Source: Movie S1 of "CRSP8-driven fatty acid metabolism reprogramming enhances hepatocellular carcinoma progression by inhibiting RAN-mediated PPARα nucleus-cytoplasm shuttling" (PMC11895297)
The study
The authors change the level of CRSP8, a subunit of the Mediator transcription complex, in human liver cancer cells and test what it does in lipid metabolism and tumour growth.

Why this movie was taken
It belongs to a live pulse-chase experiment in SNU-449 cells, either control or with CRSP8 knocked down by siRNA; which of the two is shown here is not certain. Cells were given BODIPY-palmitate, a fluorescent 16-carbon fatty acid analogue that can enter neutral lipids (green), chased (24 h in the legend, 12 h in the methods), and labelled with MitoTracker deep red for mitochondria (apparently red here). Blue is presumably a nuclear stain; the live dye is not named. Super-resolution structured illumination (HIS-SIM). The first frame shows a whole cell, the last a closer view. A printed counter reads 0 in the first frame and 175 in the last, without units. No scale bar.

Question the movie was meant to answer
Where is the fluorescent fatty acid relative to the mitochondria, and how do the two behave over time?

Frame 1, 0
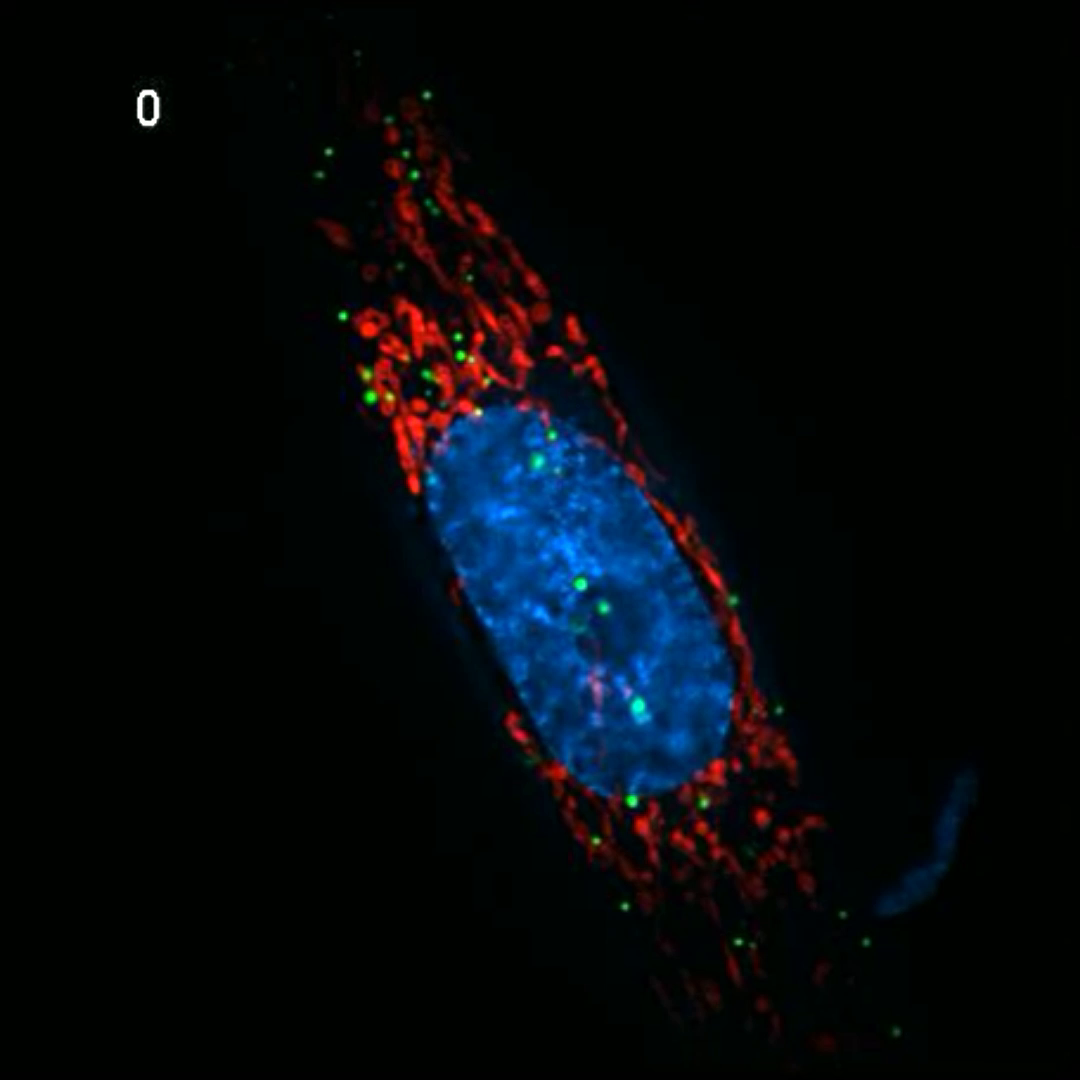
This hepatocellular carcinoma cell appears to be holding its labelled fatty acid in a few compact stores rather than spread through its mitochondria. Liver cancer cells normally activate imported palmitate to acyl-CoA, then either esterify it into triglyceride, kept in lipid droplets, or pass it through the carnitine shuttle into mitochondria for β-oxidation. Lipases and lipophagy can release stored fat, and droplet-mitochondrion contacts may ease the transfer. The chase asks where BODIPY-palmitate ends up, and whether CRSP8, acting through Mediator on transcription, shifts that balance; which condition this cell represents is unknown.

BODIPY-palmitate sits in small round puncta, most likely lipid droplets, though without a droplet or lysosome marker some could be lysosomes. Several abut or overlap mitochondria in the dense cluster at one nuclear pole, while others lie alone toward the cell's tips. Overlap in one image cannot separate contact from import, and the dye does not itself report oxidation. Puncta over the nucleus probably lie above or below it or in an envelope fold, since faint MitoTracker signal appears there too.

The mitochondria gather at both nuclear poles and thread along one flank, mixing tubules with short, rounded and ring-like forms. That suggests a partly fragmented network, possibly from stress or illumination.

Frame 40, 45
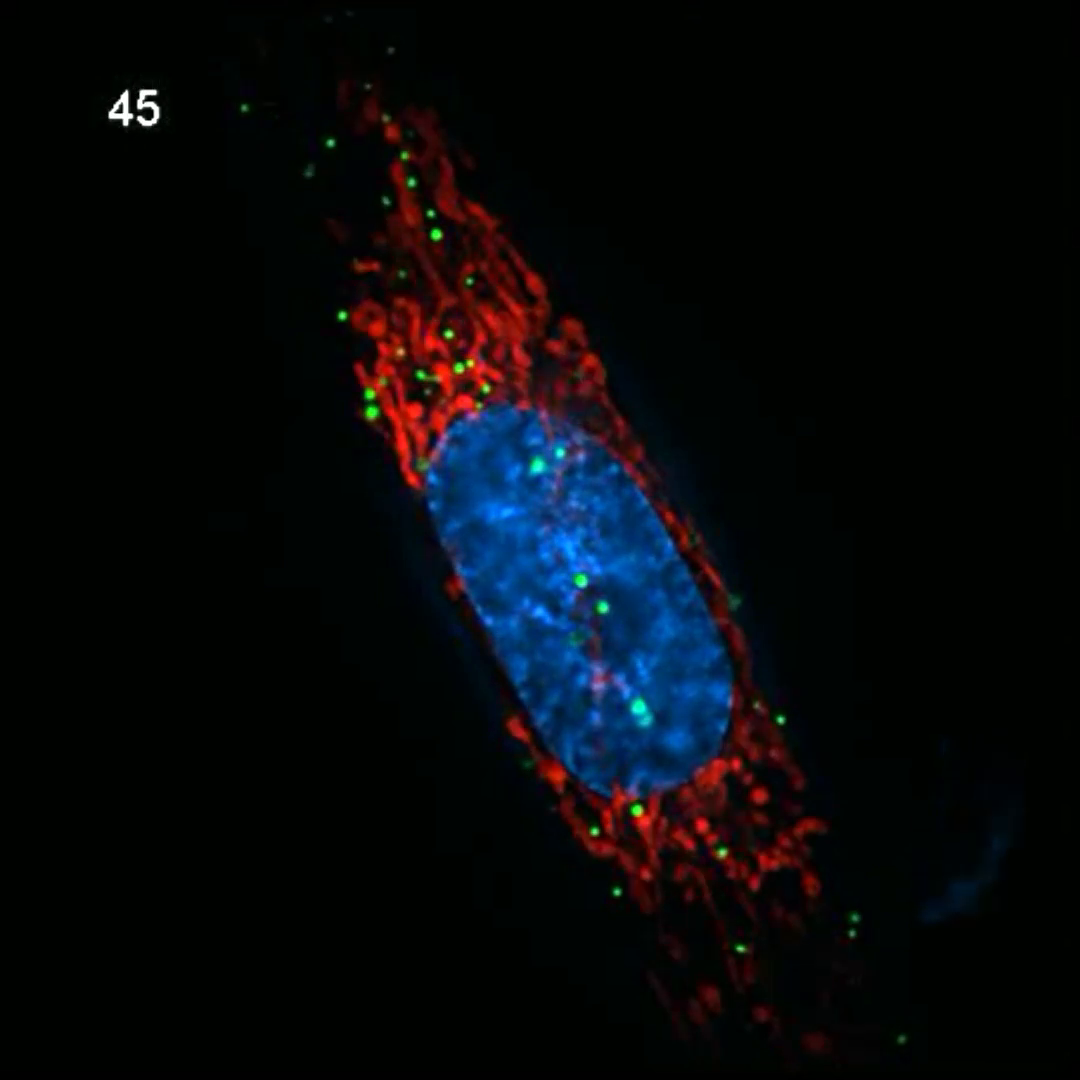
The cell keeps its labelled fatty acid in discrete stores while rearranging them locally, with no visible spread of BODIPY-palmitate into the mitochondrial network. At the crowded nuclear pole, two puncta draw together into one elongated spot by 20, then appear as two again at 45. That argues for transient contact or close passage rather than stable fusion, as either droplets or lysosomes could do. In the opposite arm, two puncta meet and part in the same way between 20 and 30. Stores in the nearby cell arm shift by short steps, probably through cytoskeletal transport or jostling. Those over the nucleus hardly move, probably because they are trapped in a tight space against it.

The mitochondria at the crowded pole now look longer and more closely interwoven, which weakens my earlier suggestion of stress fragmentation: illumination has not progressively broken up the network. Much of this is probably a settling of the imaged depth, because over the same first 30 or so counts the chromatin pattern changes fastest, more puncta appear in the arm and MitoTracker signal rises at the far pole too. Fusion could still contribute. The MitoTracker signal over the nucleus has about doubled and a faint line now runs further across it, favouring a surface groove or fold.

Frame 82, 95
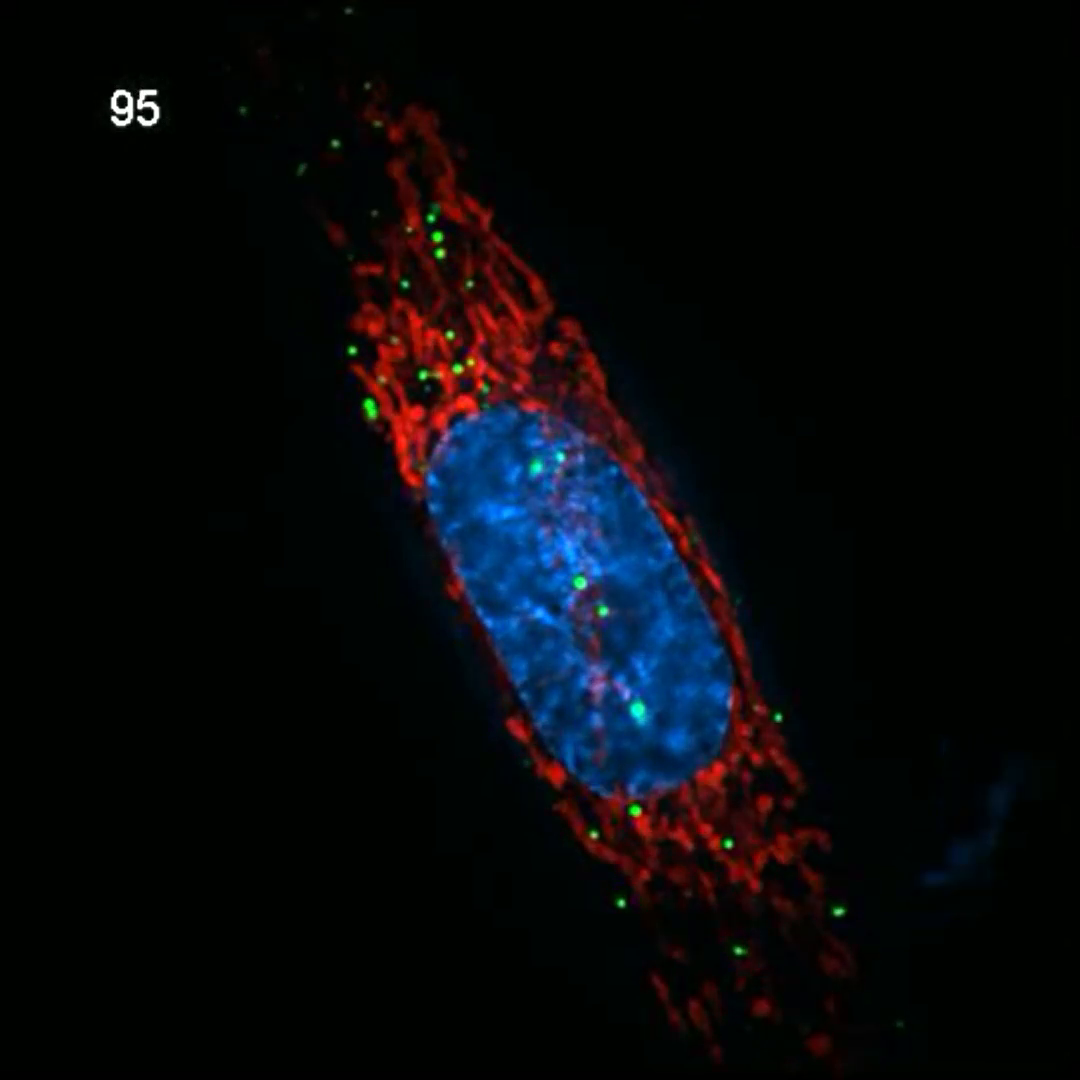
The cell still keeps its BODIPY-palmitate packaged, and the main change is pairing between stores, some lasting and some brief. Beside the crowded nuclear pole, two puncta meet by about 60 and remain together to 95, still two-lobed. Such lasting contact without visible merging suggests docking or tethering rather than coalescence; droplets and lysosomes can both do this. In the arm beyond that pole, two other puncta touch at about 60, turn about each other, then come apart by 85 to 90 and end in a row, so that contact was reversible. In the opposite arm, two puncta close up at about 55 and stay together, with separate lobes still visible at times between 80 and 90, which favours overlap or docking over fusion. Those over the nucleus stay nearly fixed.

The mitochondria remain tubular, and at the far nuclear pole several rounded profiles give way to longer, linked ones. Fusion or tubules moving into focus could explain this, but progressive fragmentation is again unsupported. MitoTracker signal over the nucleus nearly doubles again and begins to branch while the chromatin pattern changes only slowly, so thin mitochondria may be entering or filling envelope folds, although slow focus drift or redistribution of the dye is not excluded. MitoTracker-labelled tubules show no gain in BODIPY signal, so no bulk transfer is detectable; slow transfer, or loss of fluorescent products, could still go unseen.

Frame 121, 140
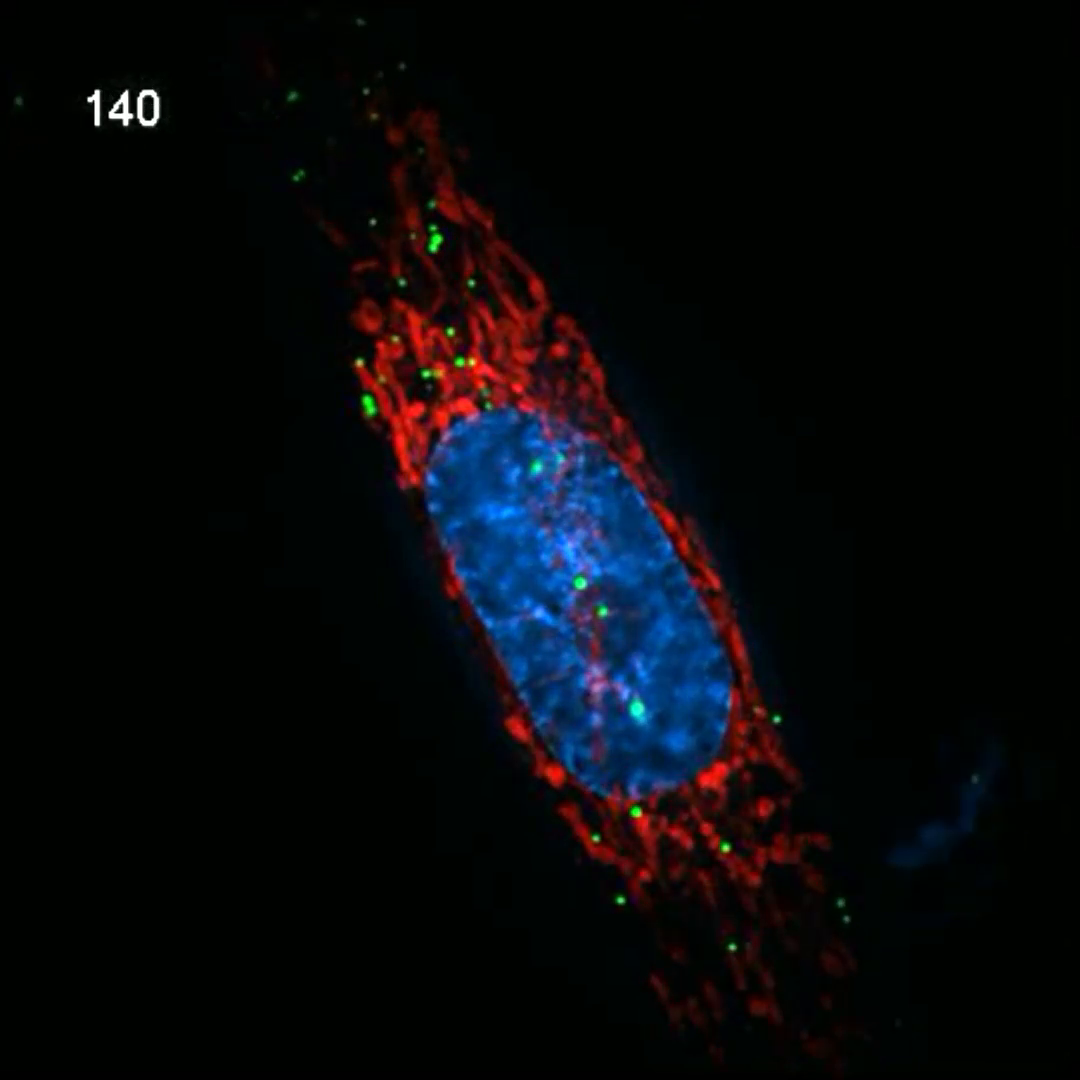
The cell keeps regrouping its BODIPY-palmitate stores without visibly merging them. In the arm beyond the crowded nuclear pole, puncta spaced in a row at 95 close up, and the two that parted earlier touch again by about 120; they stay clustered at 140 with separate lobes. Shared microtubule tracks or a gap between mitochondrial tubules could gather them, and tethering could then hold them. The older pair beside that pole also remains two-lobed.

In the opposite arm, the paired spot I described earlier separates into two puncta by 130 and is still apart at 140, so overlap or reversible contact now fits better than fusion.

At the cell edge, one punctum moves to the tip of a mitochondrial tubule by 140. That is a candidate contact, but no BODIPY signal spreads along the tubule, so fatty acid transfer is not shown. The mitochondria stay tubular; weaker MitoTracker signal in the outer arms could be bleaching or focus drift rather than depolarisation. Over the nucleus the MitoTracker signal still rises, now as a long axis with short side branches, which looks like a branching groove or set of folds in the envelope. The rise alone cannot tell mitochondria entering the folds from a small change in depth or leaked dye.

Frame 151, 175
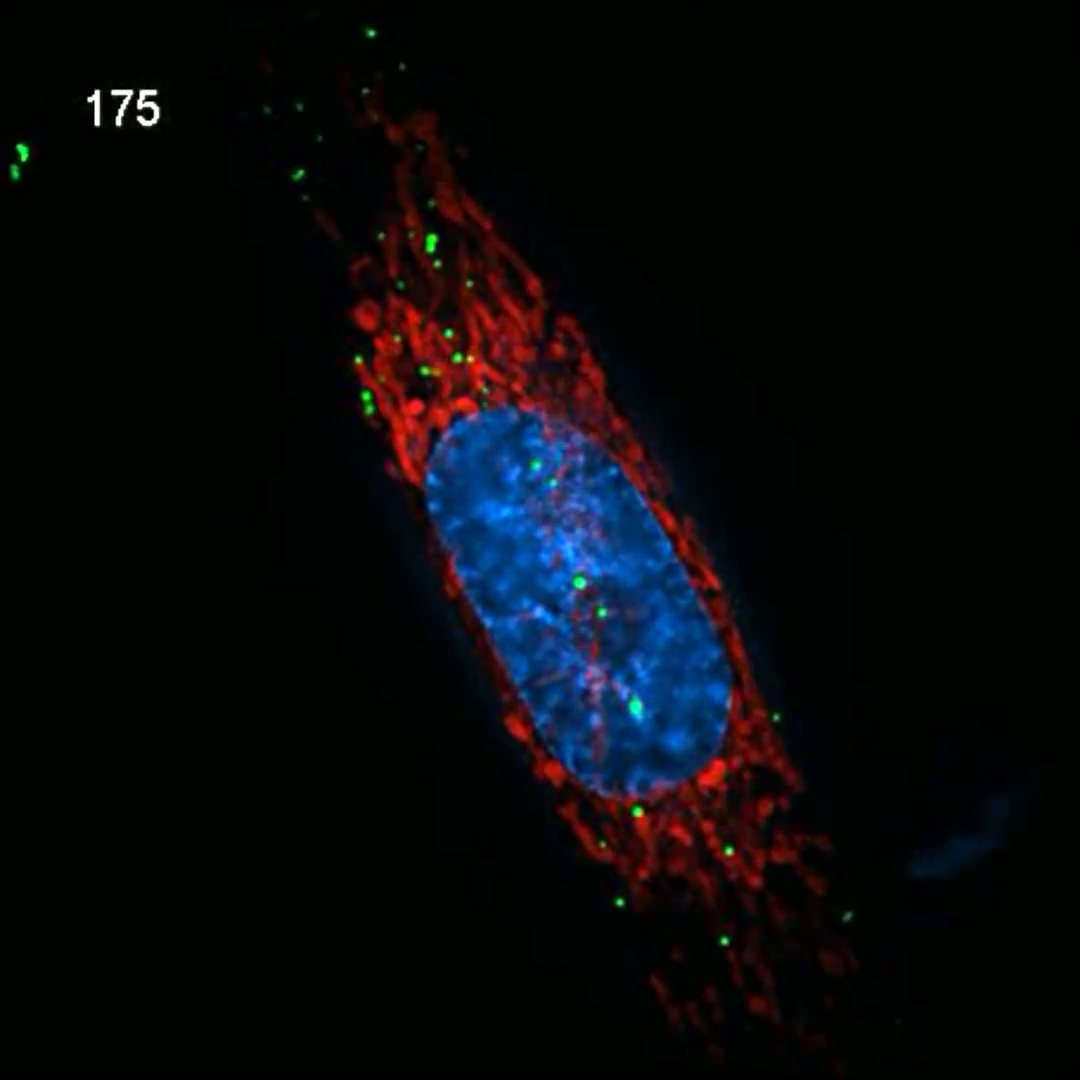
The cell's BODIPY-palmitate stores keep associating and separating while their fatty acid stays packaged. In the arm beyond the crowded nuclear pole, the cluster holds until about 165, then one punctum lies apart by 175, leaving a two-lobed pair. Tethering there was therefore at most partial or reversible, and motor pull or simple jostling could have freed it. The pair beside the nuclear pole, in close contact since about 60, also opens from about 145 and shows a clear gap by 165, so that long docking ends without coalescence. In the opposite arm, the two puncta become one spot again by 145, nearly vanish between 160 and 170 and return faintly at 175, which movement in depth explains better than fusion or loss of fatty acid.

Over the nucleus, a small punctum brightens beside the MitoTracker-marked line at about 155 while its small neighbour fades by 170. Both are visible together for a while, so these are probably two stores changing depth rather than one travelling along the fold. Their larger neighbours stay fixed, and the MitoTracker signal there levels off.

The punctum at the edge stays at its mitochondrial tubule tip, suggesting sustained proximity, yet the tubule gains no visible BODIPY signal. The mitochondria keep their tubular layout. Together this favours persistent storage over bulk transfer, but cannot measure oxidation or identify a CRSP8 effect.

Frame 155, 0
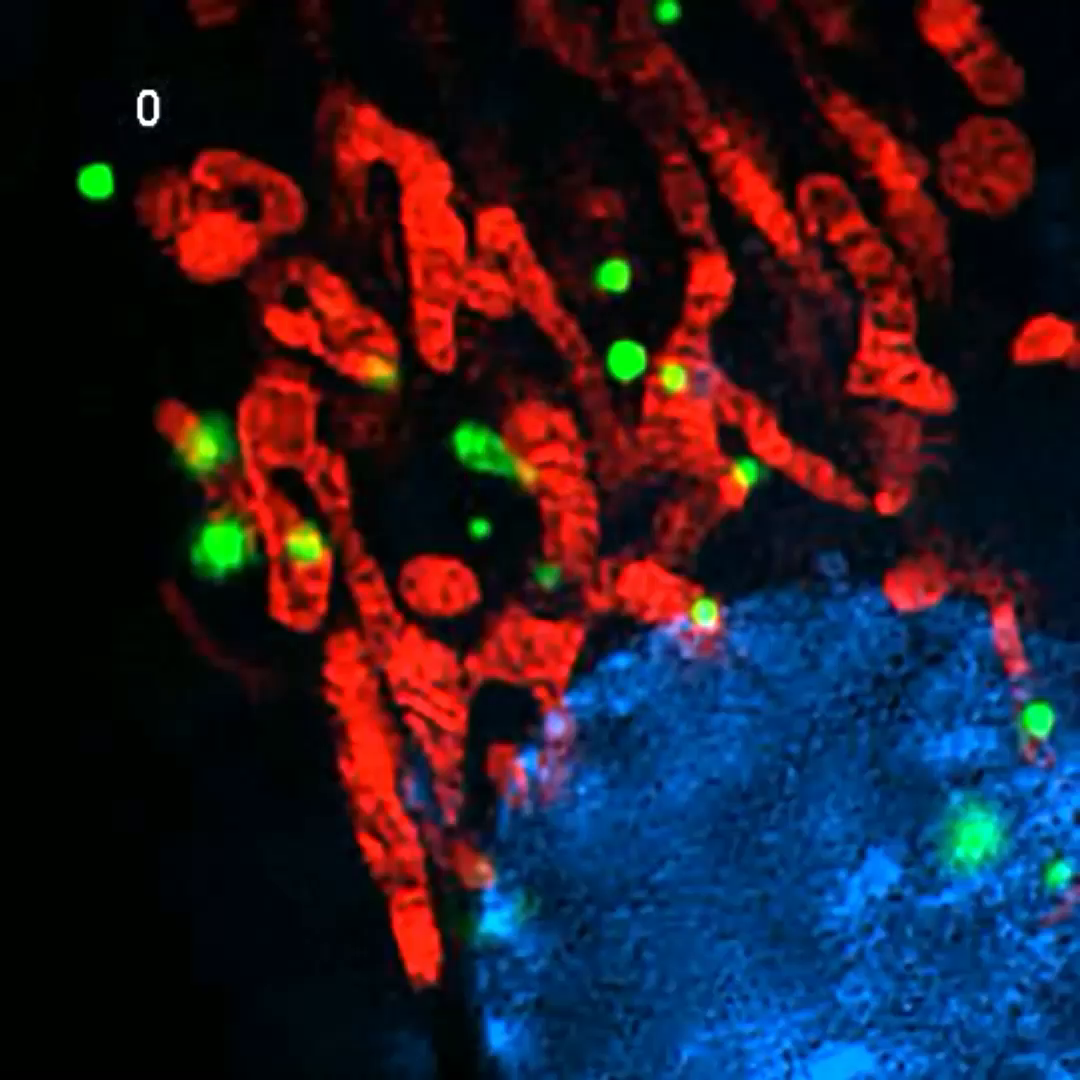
The counter has restarted, and the mitochondrial pattern matches the whole-cell view at the same count, so this is the crowded nuclear pole of the same cell at the start of the same recording, magnified, not a change after 175. Here the cell keeps most BODIPY-palmitate in compact stores, some free in the cytosol and others against mitochondria. One tapered store meets a tubule's side at its narrow end, with MitoTracker overlap only there, as expected for a local contact. It could be a deformed droplet, two small stores together, or a lysosome. Other puncta overlap tubule ends, where docking and depth overlap remain inseparable, and BODIPY does not spread along any tubule.

The mitochondria show crosswise banding, probably cristae and the matrix between them, although reconstruction can exaggerate fine texture. Such ordered inner membranes argue against widespread swelling. Several ring-like forms I first read as partial fragmentation now look more like bent or looped tubules, though a few rounded ones remain.

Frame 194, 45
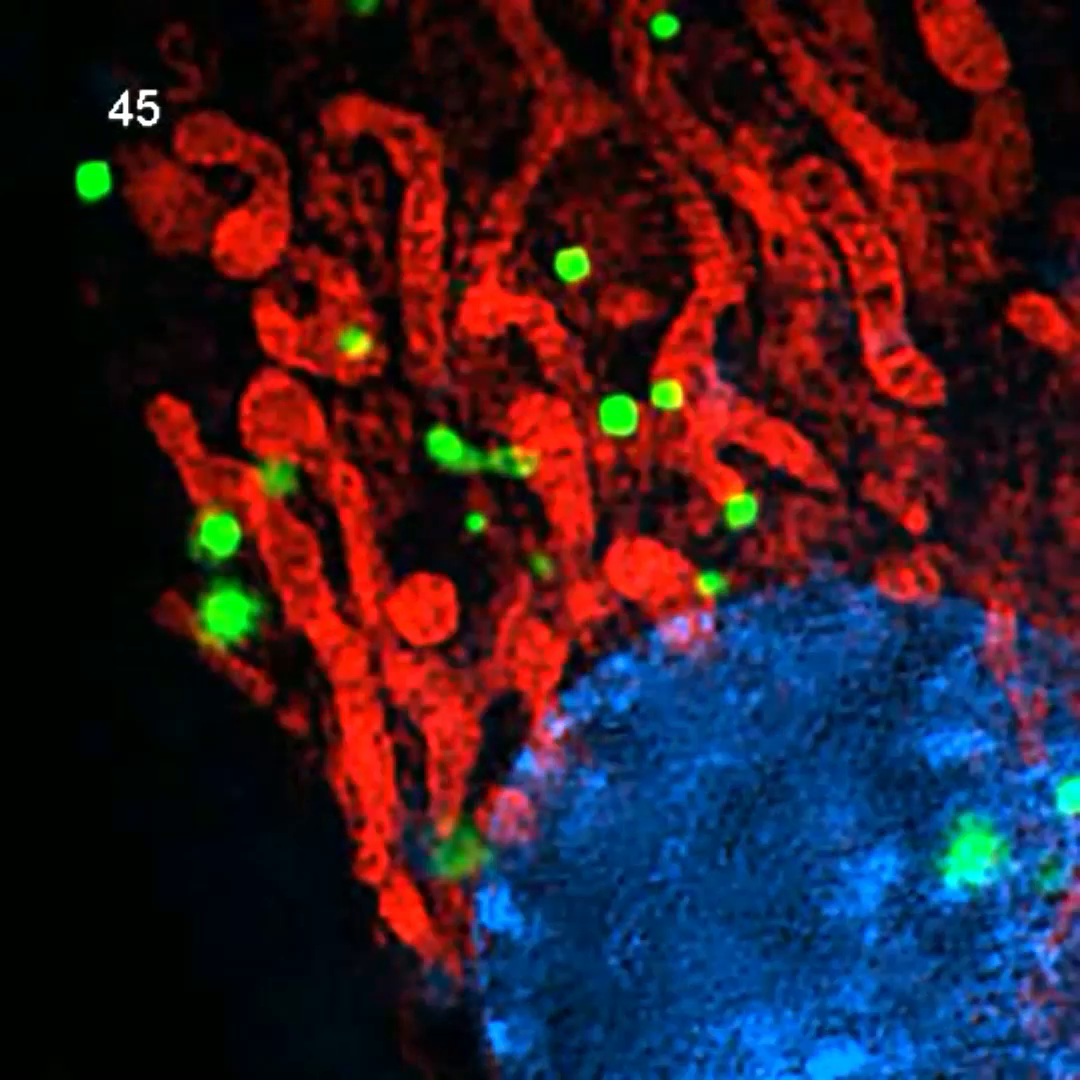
The cell draws one BODIPY-palmitate store out lengthwise while its narrow end stays on the same mitochondrion. The tapered store becomes a club by 20 and a two-lobed body with a thinner neck by 45, about a quarter longer than at the start, as its far end moves away from the contact. A cytoskeletal motor probably pulls against a tether. Surface tension normally keeps droplets round, so this now favours a tubulating lysosome or endosome over my deformed-droplet reading, though linked small droplets remain possible. BODIPY still does not spread along the mitochondrion.

At the cell edge, a store that first overlaps a mitochondrion leaves it and presses against a free neighbour from about 15 to 40; the two are separate again at 45, fitting reversible contact or overlap rather than lasting fusion. A second store shifts off the body of the next mitochondrion and by 30 sits in the junction between two mitochondria, where it stays. A free store further out darts inward by about 30 and returns by 45, a back-and-forth run that suggests opposing motors.

Beside them, mitochondrial segments line up into a nearly continuous tubule by 45, through fusion or overlap. Their cristae-like banding fades amid grainier MitoTracker signal; a changed depth or bleaching could explain this, so I would not infer cristae loss or depolarisation.

